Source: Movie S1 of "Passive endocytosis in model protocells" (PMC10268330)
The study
The authors make giant unilamellar vesicles from oleic acid/oleate, as cell-free models of primitive cells, and test by microscopy and simulation how they respond when their volume and membrane area are changed.

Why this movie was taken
It follows vesicles in real time during a combined stimulus: a hyperosmotic shock (Na-bicine raised by 100 mM from 50 mM), which draws water out, together with added oleate micelles (1 mM in the caption), which supply membrane lipid. Single panel. The caption does not name the dyes; from the text, blue is most likely calcein blue, a water-soluble dye enclosed in the vesicles, and magenta is most likely Cy5-labelled DNA (28-mer) in the outside solution. The membrane itself is probably not labelled. Vesicles were probably settled on the bottom of an open well, with the stimulus pipetted in. Field 126 x 126 µm (about 0.25 µm per pixel). Real-time playback; frame interval and exact moment of addition are not stated.

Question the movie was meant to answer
Does the shape or internal organisation of the vesicles change after the combined stimulus, and if so how and how fast?

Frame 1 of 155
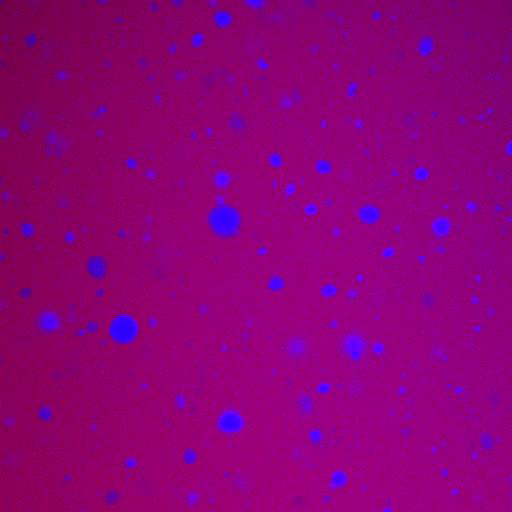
These are cell-free protocells: oleic acid/oleate bilayers, each closed around a pool of buffer. Fatty acid membranes like these are known to be dynamic, with single molecules flipping between leaflets and exchanging with the solution, and near the pKa of the bilayer-bound acid, oleate from added micelles can insert and enlarge the membrane. Water crosses readily, while large or charged solutes such as DNA are held back. A vesicle's shape therefore depends on its membrane area relative to its enclosed volume. The experiment pushes on both: extra Na-bicine outside should draw water out, while micelles supply lipid, leaving surplus membrane that must bend or fold somewhere.

At this moment the vesicles look like intact, mostly rounded compartments, up to about 8 µm across. The larger ones in focus are evenly filled with the probable calcein blue and exclude the probable Cy5-DNA, so their membranes are sealed and no outside solution is visible within them. Fainter, blurred vesicles probably lie out of the focal plane. A few small ones look oval or paired, perhaps slightly slack or touching neighbours. I see no clear sign of a response, so this is probably a state before the stimulus acts, though the moment of addition is unknown.

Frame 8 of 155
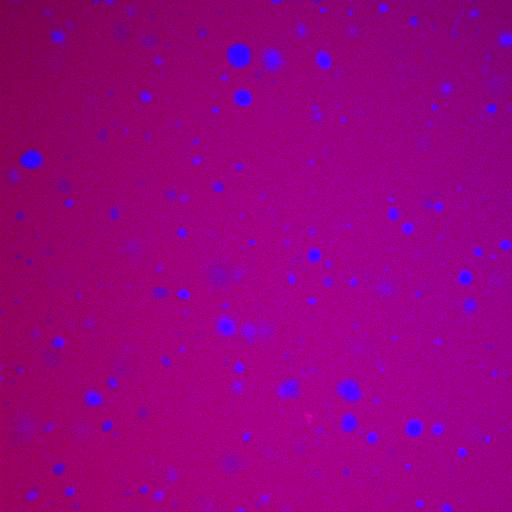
The protocells still behave as sealed, simple compartments, and they show no clear response to osmotic water loss or added lipid. Those in focus keep evenly filled lumens that exclude the probable Cy5-DNA, and none shows an inward fold, internal compartment or division. Some outlines turn briefly oval or angular. That could be a slightly slack membrane undulating, but the changes come and go and may partly reflect motion during exposure.

The vesicles mainly drift together, by about 13 µm, so the liquid carrying them is probably flowing, or the sample is shifting; pipetting could cause this but is not shown. The largest vesicle fades to a faint disc, without shrinking away, as others sharpen. This suggests vesicles at different depths crossing the focal plane rather than bursting or leaking dye. A small DNA-bright speck now lies outside the vesicles, possibly an aggregate. The stimulus has probably not yet acted visibly here.

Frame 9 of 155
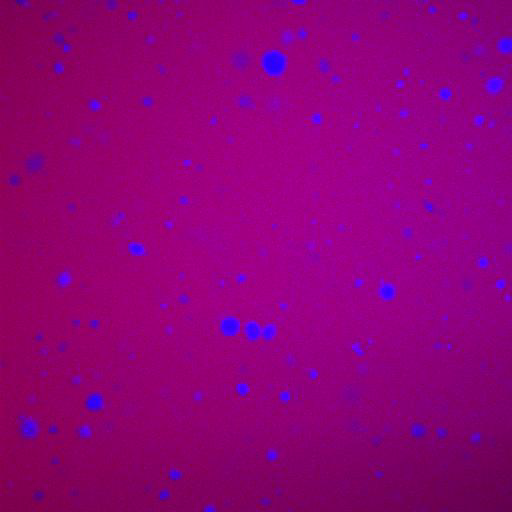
The protocells have still not folded or divided. Instead, a different layer of the population has come into focus. Many vesicles reappear about 1 µm from their earlier positions: several that were sharp are now faint discs, while blurred ones become crisp, filled lumens. Bursting or dye leakage would not explain this coordinated exchange, so the vesicles have probably been lifted or lowered relative to the focal plane, by liquid movement or refocusing. They are evidently spread through some depth rather than lying in a single settled layer.

The newly sharp vesicles, including a row of three neighbours, are round to slightly oval, hold the probable calcein blue evenly and exclude the probable Cy5-DNA. The row was already there as blurred discs, so it did not arise by division.

The outside DNA signal is dimmer toward one corner. Incoming solution could be diluting the dye there, but uneven illumination or focus would look similar, so this does not establish that the stimulus has arrived.

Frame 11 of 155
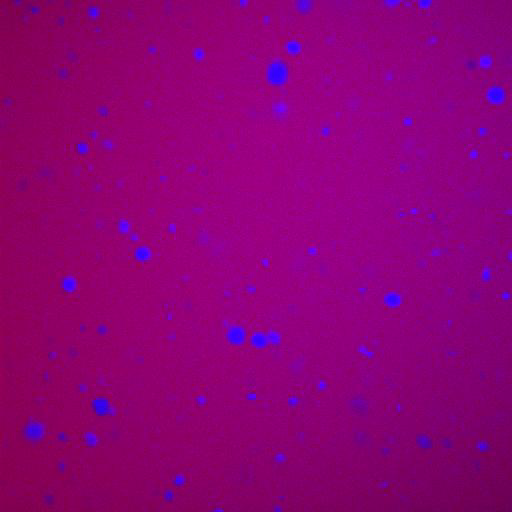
The protocells have not folded inward or divided, but several membranes look slack enough to flex. The largest vesicle, round before, is now oval and somewhat narrower across one axis. Smaller neighbours are stretched along a different axis, while a previously oval vesicle and the middle one of the row of three have rounded up. Motion during exposure would stretch all of them the same way, so part of this is probably real undulation of membranes with a little spare area. Early water loss or lipid uptake could supply that area, but oval shapes were present from the start, so this is not yet a clear response.

The lumens remain filled and exclude the probable Cy5-DNA. The population drifts together by about 2–3 µm while focus still shifts: one bright vesicle fades to a faint disc, and blurred ones sharpen. The small lobe beside one large vesicle may be a neighbour coming into focus rather than a bud.

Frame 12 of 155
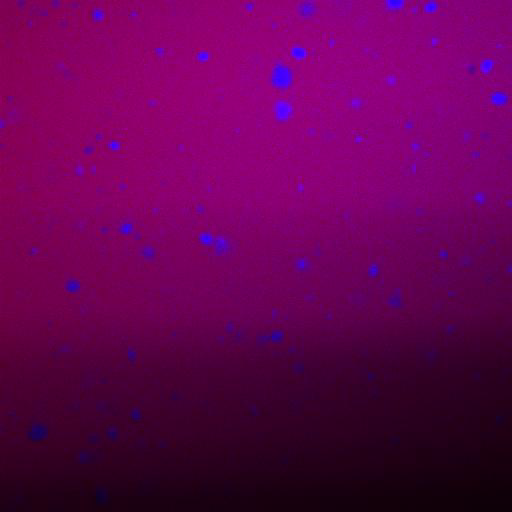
The protocells show no folding, division or bursting here; what changes is probably how the optical plane cuts through the sample. Across the darkened half, the probable Cy5-DNA outside and the probable calcein blue inside fade together. Incoming solution could dilute the outside DNA, but would not directly dim dye sealed inside membranes, and leakage would not remove the DNA signal. If the image was scanned line by line, the plane probably moved toward or past the edge of the liquid during the scan. Pipetting could jolt the well this way, but refocusing would too.

In the brighter half, the largest vesicle stays filled and excludes DNA, while its blurred neighbour becomes a crisp lumen. In the former row of three, two vesicles almost disappear as the third stays visible, again fitting a depth change. The dim corner noted at frame 9 now looks more like tilt or focus than dilution. Arrival of the stimulus remains unproven.

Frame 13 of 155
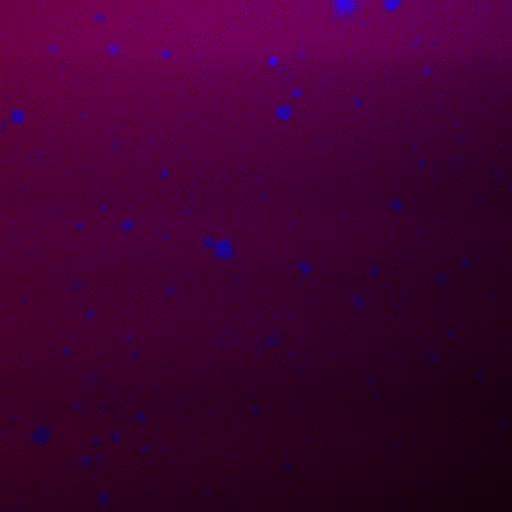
The protocells still show no folding, division or bursting. The probable Cy5-DNA outside and the calcein blue inside have now dimmed together across nearly the whole field, with only one edge still fairly bright. That joint fall again argues for changed focus or detection rather than dilution, dye loss or shrinkage.

In the half that was already dark, most vesicles keep their arrangement within about 1–1.5 µm. In the other half they are rearranged or replaced, too much to match most with confidence. This fits a jolt partway through a line-by-line scan at frame 12, whose dark part already recorded the new state. In a touching pair, the larger vesicle sharpens as the smaller fades, again probably a depth change, not transfer of contents.

Visible lumens remain filled and distinct from the DNA solution, so the membranes appear sealed. Pipetting may have caused the jolt, but arrival of salt or micelles remains unproven.

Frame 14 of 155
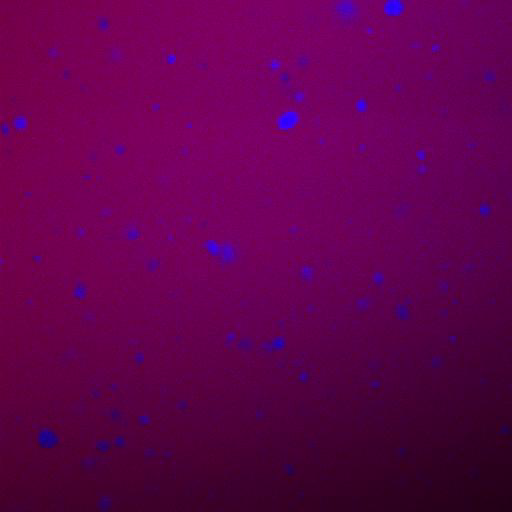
The protocells come through the disturbance intact: the probable Cy5-DNA outside and the calcein blue inside brighten together over most of the field, leaving only one corner dim. Such quick joint recovery supports a passing optical or focus change at frames 12–13. Dilution would have affected mainly the outside DNA, and leaked calcein blue would not return to the lumens.

Most vesicles keep their arrangement while drifting together by about 1–2 µm, so the abrupt rearrangement has given way to gentler movement. Depth still shifts: in the touching pair the larger vesicle now blurs as the smaller sharpens, reversing the previous frame, which argues against transfer of contents. Newly visible lumens elsewhere are probably vesicles entering focus.

One large vesicle is clearly oval, evenly filled and DNA-excluding. Its long axis lies across the drift, so motion blur is an unlikely cause. Its membrane may be slack, but its earlier outline was too blurred to show whether this is new. No vesicle visibly folds inward or divides.

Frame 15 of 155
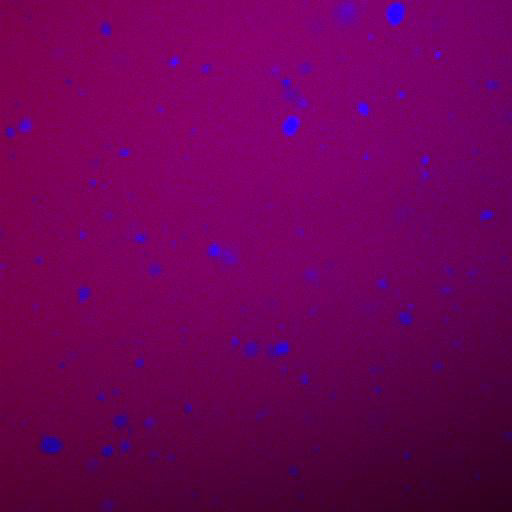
The protocell membranes look slack enough to take non-spherical shapes, though no vesicle has folded inward, budded or divided. The large oval vesicle stays about as elongated, but its long axis has swung by roughly 30°. It may have turned in the flow, or its membrane may have flexed; one interval cannot separate these. A second large vesicle, only partly in view at frame 14, is now oval (about 5.5 by 4 µm) along a different axis, so whether its shape is new cannot be said. A third, nearly round before, lengthens slightly along yet another axis, so simple motion blur does not explain them all. Spare membrane area would permit this, but similar shapes came and went earlier, so it is not yet a clear osmotic or micelle response.

Lumens still hold the probable calcein blue and exclude the probable Cy5-DNA, with no obvious shrinkage. The population drifts together by about 1–2 µm, and the larger vesicle of the touching pair fades further, probably through depth. Both signals recover a little more toward the dim corner, continuing the optical recovery.

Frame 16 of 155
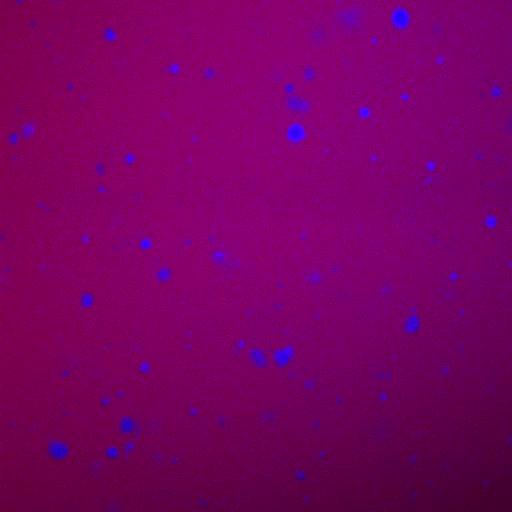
The protocell membranes do not hold their oval shapes. Two large vesicles that were clearly elongated at frame 15 are now nearly round, without obvious shrinkage, while the lumens still hold the probable calcein blue and exclude the probable Cy5-DNA. This favours brief flexing of slightly slack membranes over a stable deformation, although an elongated vesicle tipping end-on, or distortion from movement during the scan, could look similar.

Elsewhere, one blurred vesicle sharpens into an oval. Its neighbour now appears as a larger lumen with a smaller lobe, but a blurred partner already lay against the bright one, so this is probably two adjoining vesicles changing depth, not budding or fusion.

The population drifts together by about 2 µm, and both signals recover further toward the dim corner. No inward fold or division is visible, so a response to salt or micelles remains unproven.

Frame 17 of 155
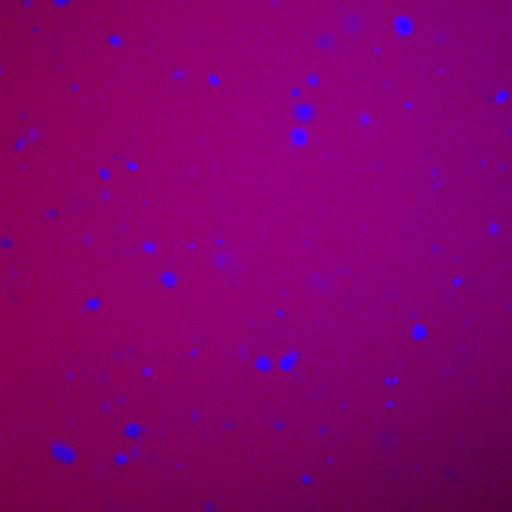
The protocells keep flexing, with different vesicles losing and gaining elongation in the same interval. The oval one beside the lobed vesicle rounds up, as does another oval farther off, while a large vesicle that was nearly round stretches obliquely to about 6–7 µm, with a hint of two lobes. These opposite changes fit slightly slack membranes, but the lobed outline could also be a second vesicle coming into focus against the first, so I would not call it a constriction or division.

Two apparent topology changes are doubtful too. A small side-by-side pair becomes crisp, but was already a faint pair, so it did not just divide. Two blurred, touching discs now read as one bright lumen; fusion is possible, but one vesicle sharpening while its partner leaves focus is likelier.

Lumens still exclude the probable Cy5-DNA, without obvious shrinkage or inward folds. The vesicles drift together by about 2 µm, so flow probably continues, and no clear osmotic or micelle response is visible.

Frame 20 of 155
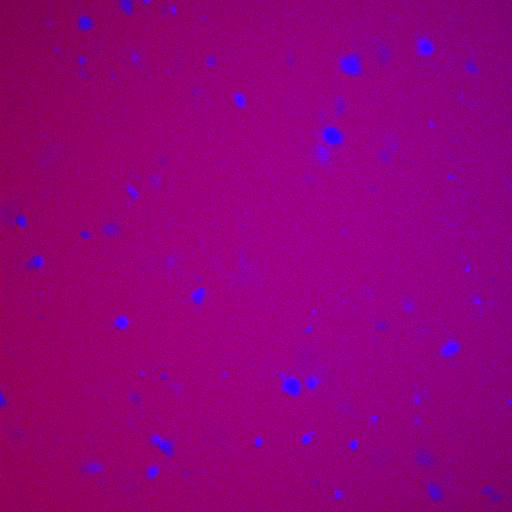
The protocells remain sealed, and some show more pronounced shape changes, but none has clearly folded inward or divided. The clearest case is a well-focused vesicle, round at first, that ends as an oval of about 4 by 2.5 µm with its long axis across the drift, so motion blur is an unlikely cause. A slack membrane flexing, perhaps after some water loss or lipid uptake, would fit, but so would a vesicle already elongated and turning in the flow. A larger vesicle also lengthens, to about 5 by 4 µm, but along the drift, where flow or blur could contribute.

Lobed outlines prove unreliable as signs of budding. In the large side-by-side pair, one vesicle's lobe fades while its partner briefly gains a lobe that then weakens, probably from neighbours changing depth. The two-lobed vesicle of frame 17 rounds and blurs, which argues against constriction. Another now looks two-lobed, but a faint neighbour was already beside it.

The population drifts together by about 8–9 µm, and both signals recover almost fully at the dim corner. Lumens still exclude the probable Cy5-DNA, so a response to the stimulus remains unproven.

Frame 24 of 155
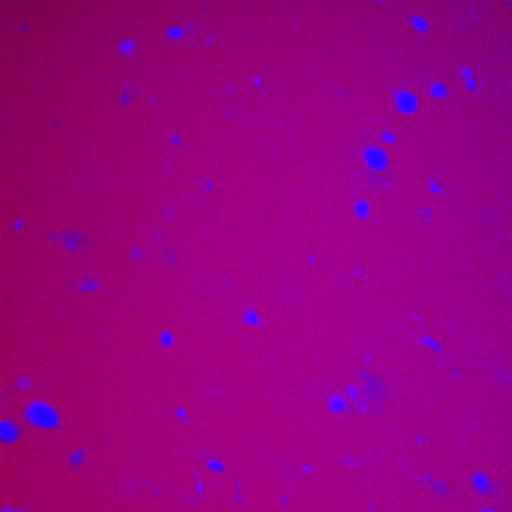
The protocells are deforming more, but none has clearly folded inward or divided. The clearest candidate is a well-focused, nearly round vesicle that becomes a teardrop, then two small touching lobes. A slack membrane narrowing at a neck could do this. However, its neighbour briefly shows a similar tail and then rounds up, so movement during exposure or a depth change could also explain it. From frame 22 several of the smallest vesicles also trail thin, irregular tails, and the second member of the side-by-side pair stretches and breaks into faint patches. Elsewhere the reverse happens: a two-lobed pair comes to look like a single oval, without proof of fusion.

The population keeps drifting at about 3 µm per frame, little faster than at frame 20, and many vesicles now lie elongated along it. Blur or flow may therefore contribute, including to the 8 by 6 µm oval carried in from the side. One large vesicle appears to widen, the opposite of osmotic shrinkage, as blurred neighbours sharpen, so it probably changed depth. Lumens in focus still hold the probable calcein blue and exclude the probable Cy5-DNA, so arrival of the stimulus remains unproven.

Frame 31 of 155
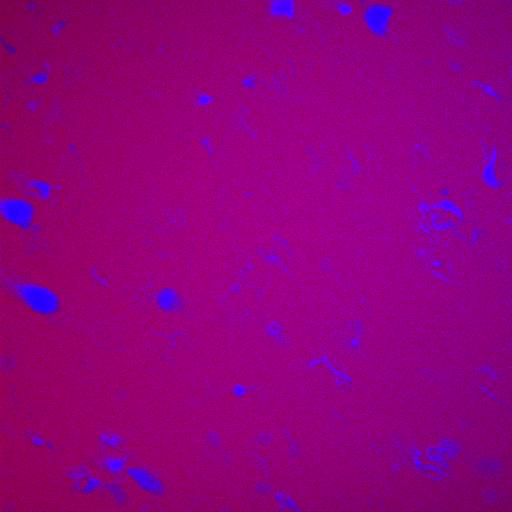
The protocells now respond: several collapse from filled spheres into folded, flattened or thread-like compartments within a few frames. In one row, the innermost vesicle stretches and breaks into strands first, the next follows as a convoluted cluster, and the largest becomes a crescent last. Another, roughly 4 µm and round, becomes a bent, branched thread about 10 µm long. Drift, now about 3.5 µm per frame, cannot by itself produce these varied shapes. The deformation I doubted at frame 24 was probably the start.

Water is probably leaving rapidly while micelles may be adding membrane, so the surplus area folds, excluding the lumen from places now showing the Cy5-DNA solution. Threads still carry probable calcein blue, so the contents are not wholly lost, but a single optical section cannot separate deep inward folds from real fragmentation.

The response is uneven: compact vesicles remain, and large ones carried in from the edges are angular or tailed, perhaps drawn out by flow. Staggered stimulus arrival would fit.

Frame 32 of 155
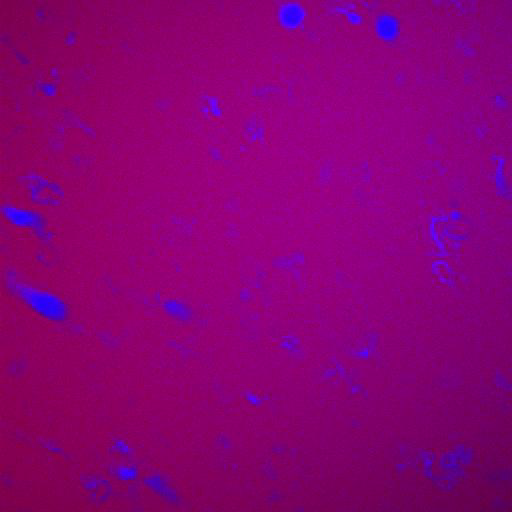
The folding spreads to more protocells, and some now look like thin shells wrapped around outside solution. Beside the large vesicle that has just drifted in, a compact lumen opens into a loop about 8 µm across, with probable calcein blue in its rim and probable Cy5-DNA solution in its middle. In the already collapsed row, the tangled strands also open into curved bands and a small, incomplete ring. An inward-folded, cup-like vesicle cut in section would look like this, as water loss and perhaps lipid uptake leave surplus membrane, but curled sheets or a depth change remain possible. Engulfment is not shown.

Elsewhere a compact vesicle becomes a branched cluster, the crescent thins, and the bent thread appears as separate pieces, perhaps because parts left focus. The large entering vesicle narrows into a spindle and a round one becomes oval, both stretched roughly along the continuing drift, so flow may contribute. Two large angular vesicles become round and stay filled, so their angularity at frame 31 was not lasting collapse; the response remains staggered.

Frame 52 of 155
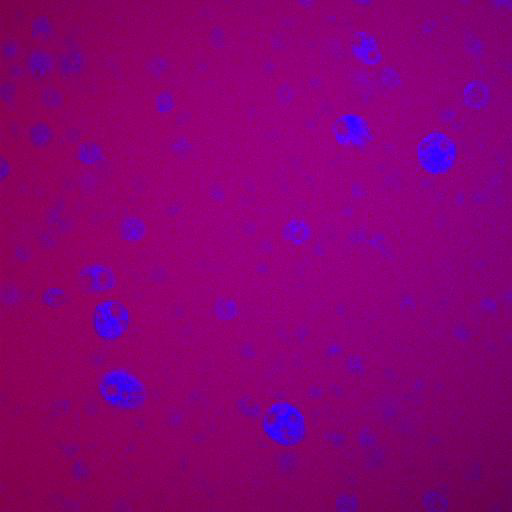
The protocells round up again, now with compartments inside them: water loss and added membrane probably folded the surplus inward around outside solution. The filled vesicle at the upper edge shows its first pockets while still a teardrop (frames 36–37), so the compartments form before it rounds. Its section widens from about 7 to 10 µm as they appear. A spindle that stretched to about 30 µm, counting a ringed lobe at its tail, shortens to an oval of about 11 µm with similar pockets.

One compact vesicle of about 4 µm that opened into a branched cluster at frame 32 gathers again by about frame 40 and is a single round, ring-like vesicle by frame 52. Its apparent pieces were mostly folds of one vesicle, so fragmentation is unlikely there. Bending energy and tension probably favour rounding as drift slows to about 0.7 µm per frame.

The clearest pockets carry most of the outside Cy5-DNA signal, which points to engulfment, as in endocytosis but without proteins. In phospholipid vesicles, hyperosmotic stress alone can produce round inward buds (PMC10859933). A single section cannot show whether necks have sealed here. Larger outlines may reflect lipid uptake and captured volume, or depth.

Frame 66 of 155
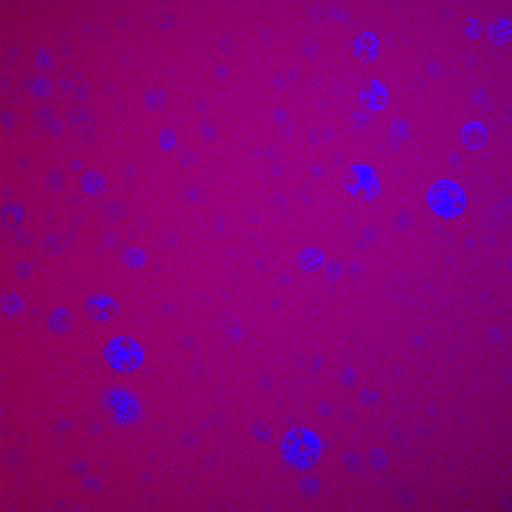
The protocells are settling into rounded, multi-compartment vesicles, and the internal pockets persist instead of being pushed back out. The large lower vesicle goes from oval to nearly round, about 10 µm across, and shows several pockets poor in probable calcein blue, one resembling the Cy5-DNA solution outside. The convoluted vesicle of frame 52 also gathers into a rounder, still lobed body. Collapse took only a few frames, but this rounding is gradual. Drift holds near 0.6–0.7 µm per frame throughout, so the membranes are probably relaxing on their own after the osmotic stress rather than following a change in flow.

Pockets shift position and number within each outline. They may be mobile inner compartments, but turning vesicles or changing depth would also expose different ones: a ring-like vesicle appears filled, then ring-like again, so it probably did not lose and regain its compartment. One large vesicle keeps a wide pocket behind a faint rim, which could be an unsealed cup or an enclosed compartment. Sealing remains unproven, and I see no division.

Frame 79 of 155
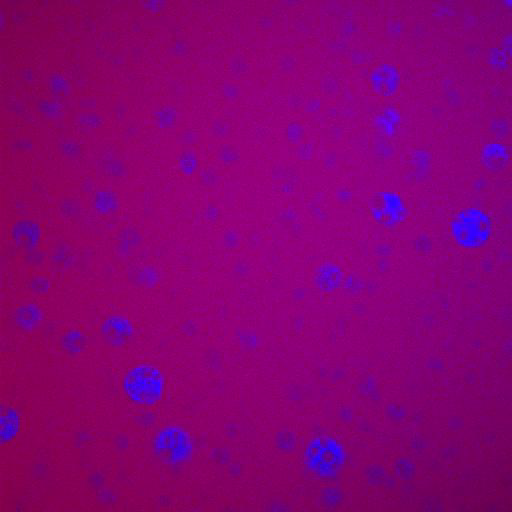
The protocells stay in their multi-compartment state. The two largest, each about 10 µm across, keep their size and filled lumens, while their pockets appear as small, discrete, mostly round holes rather than folds. That roundness fits separate inner vesicles holding outside solution, probably formed when surplus membrane folded in and pinched off. Inward buds on necks outside this section would look the same, so sealing is still unproven.

The lobed vesicle of frame 66 now reads as a round body with pockets. It sharpened only in the last few frames and travelled about 16 µm while most moved 6–9 µm, so it may have changed depth as well as rounded.

One ring-like vesicle gradually becomes a cap as its pocket shifts to one side, through a mobile inner compartment or a turning vesicle. Another, with pockets at its edge, shrinks to three lobes and dims, probably leaving focus. The wide pocket behind a faint rim persists, now beside smaller ones. I see no pockets emptying outward and no division.

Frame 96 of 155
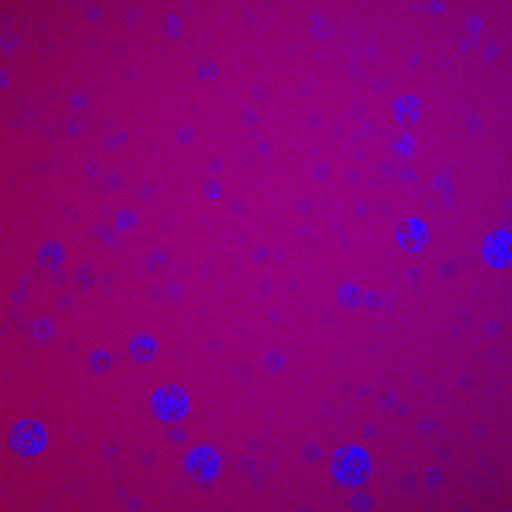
The protocells hold their multi-compartment state, so the folded-in membrane is not being pulled back out into the outer wall. The largest keep an outline of about 10 µm, and one carried in from the edge is equally round and pocketed. With sizes steady and drift near 0.5 µm per frame, the rapid osmotic phase is probably over. The probable calcein blue dims by roughly a tenth across the population, while lumens exclude the Cy5-DNA as well as before. Steady outlines argue against dilution by swelling, so the dye is probably bleaching, or this small solute is slowly leaking.

The pockets move more than the outer membrane does. In the vesicle with the wide pocket, the calcein-blue-poor space now reads as several rounded holes separated by filled partitions, within a more continuous rim. That favours inner compartments crowded against the wall over an open cup, though a turning vesicle could hide an opening. The vesicle that had become a cap again shows a pocket more enclosed by lumen, so its cap shape was not a lasting opening. The pockets still resemble the Cy5-DNA solution, but their sealing remains unproven. I see no expulsion or division.

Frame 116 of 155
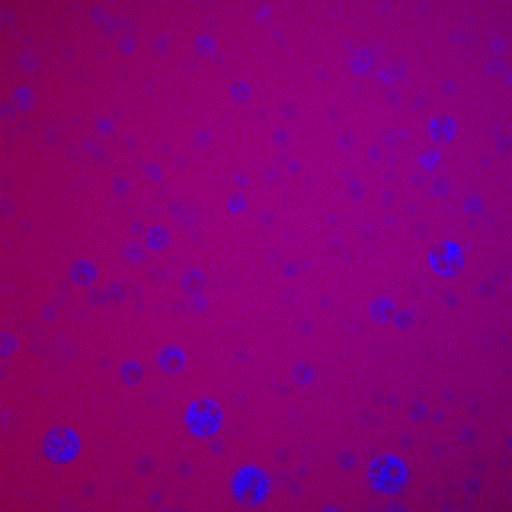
The protocells hold their multi-compartment state, and the slow changes now lie within them rather than in their outlines. The largest stay round, about 9–10 µm across, with filled lumens, while drift remains near 0.5 µm per frame. Volume and membrane area therefore seem close to balance, with no visible sign of further water loss or lipid uptake.

The pockets keep rearranging. In the vesicle that once had a wide pocket, rounded compartments crowd one side while the calcein-blue-filled lumen collects as a wedge opposite. In the lowest large vesicle, pockets near the middle give way to one toward the lower edge. Inner vesicles probably shift by diffusion or settling, though rotation or a changed optical section would look similar. The outer rim stays largely continuous, which weakly favours enclosed compartments, but their necks remain unresolved.

Two touching vesicles travel together without merging, so contact alone does not cause fusion here. I see no expulsion or division.

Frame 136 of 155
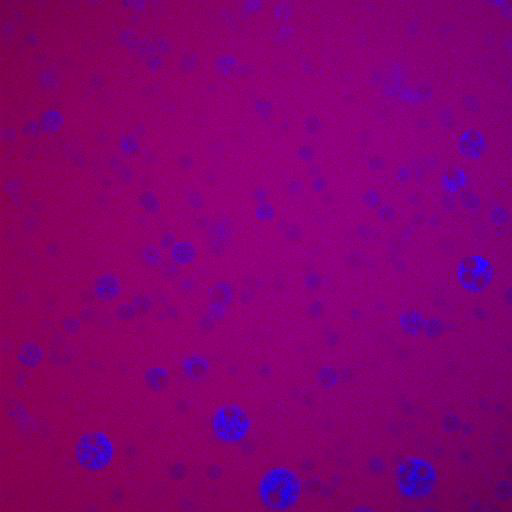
The protocells remain multi-compartment and nearly unchanged in outline, so the folded-in membrane appears stable on this timescale. The largest stay round at about 9–10 µm as drift eases to about 0.3 µm per frame. Their lumens still hold the probable calcein blue, but the dye keeps fading slowly while Cy5-DNA stays excluded, as bleaching or slow leakage of the small dye would do. Nothing visible suggests further net water loss or growth by lipid uptake.

Inside, the compartments shift but do not visibly merge. In the vesicle with the lumen wedge, several round, calcein-blue-poor pockets become more distinct while the wedge stays on the same side, so the whole vesicle has probably not turned much. In the lowest one, the pocket near the edge becomes more enclosed by lumen. Both favour separate, mobile inner vesicles over open folds, although depth changes could contribute and necks remain unresolved.

A dim, irregular vesicle gradually looks rounder and pocketed, through late relaxation or better focus. The touching pair still does not merge, and I see no expulsion or division.

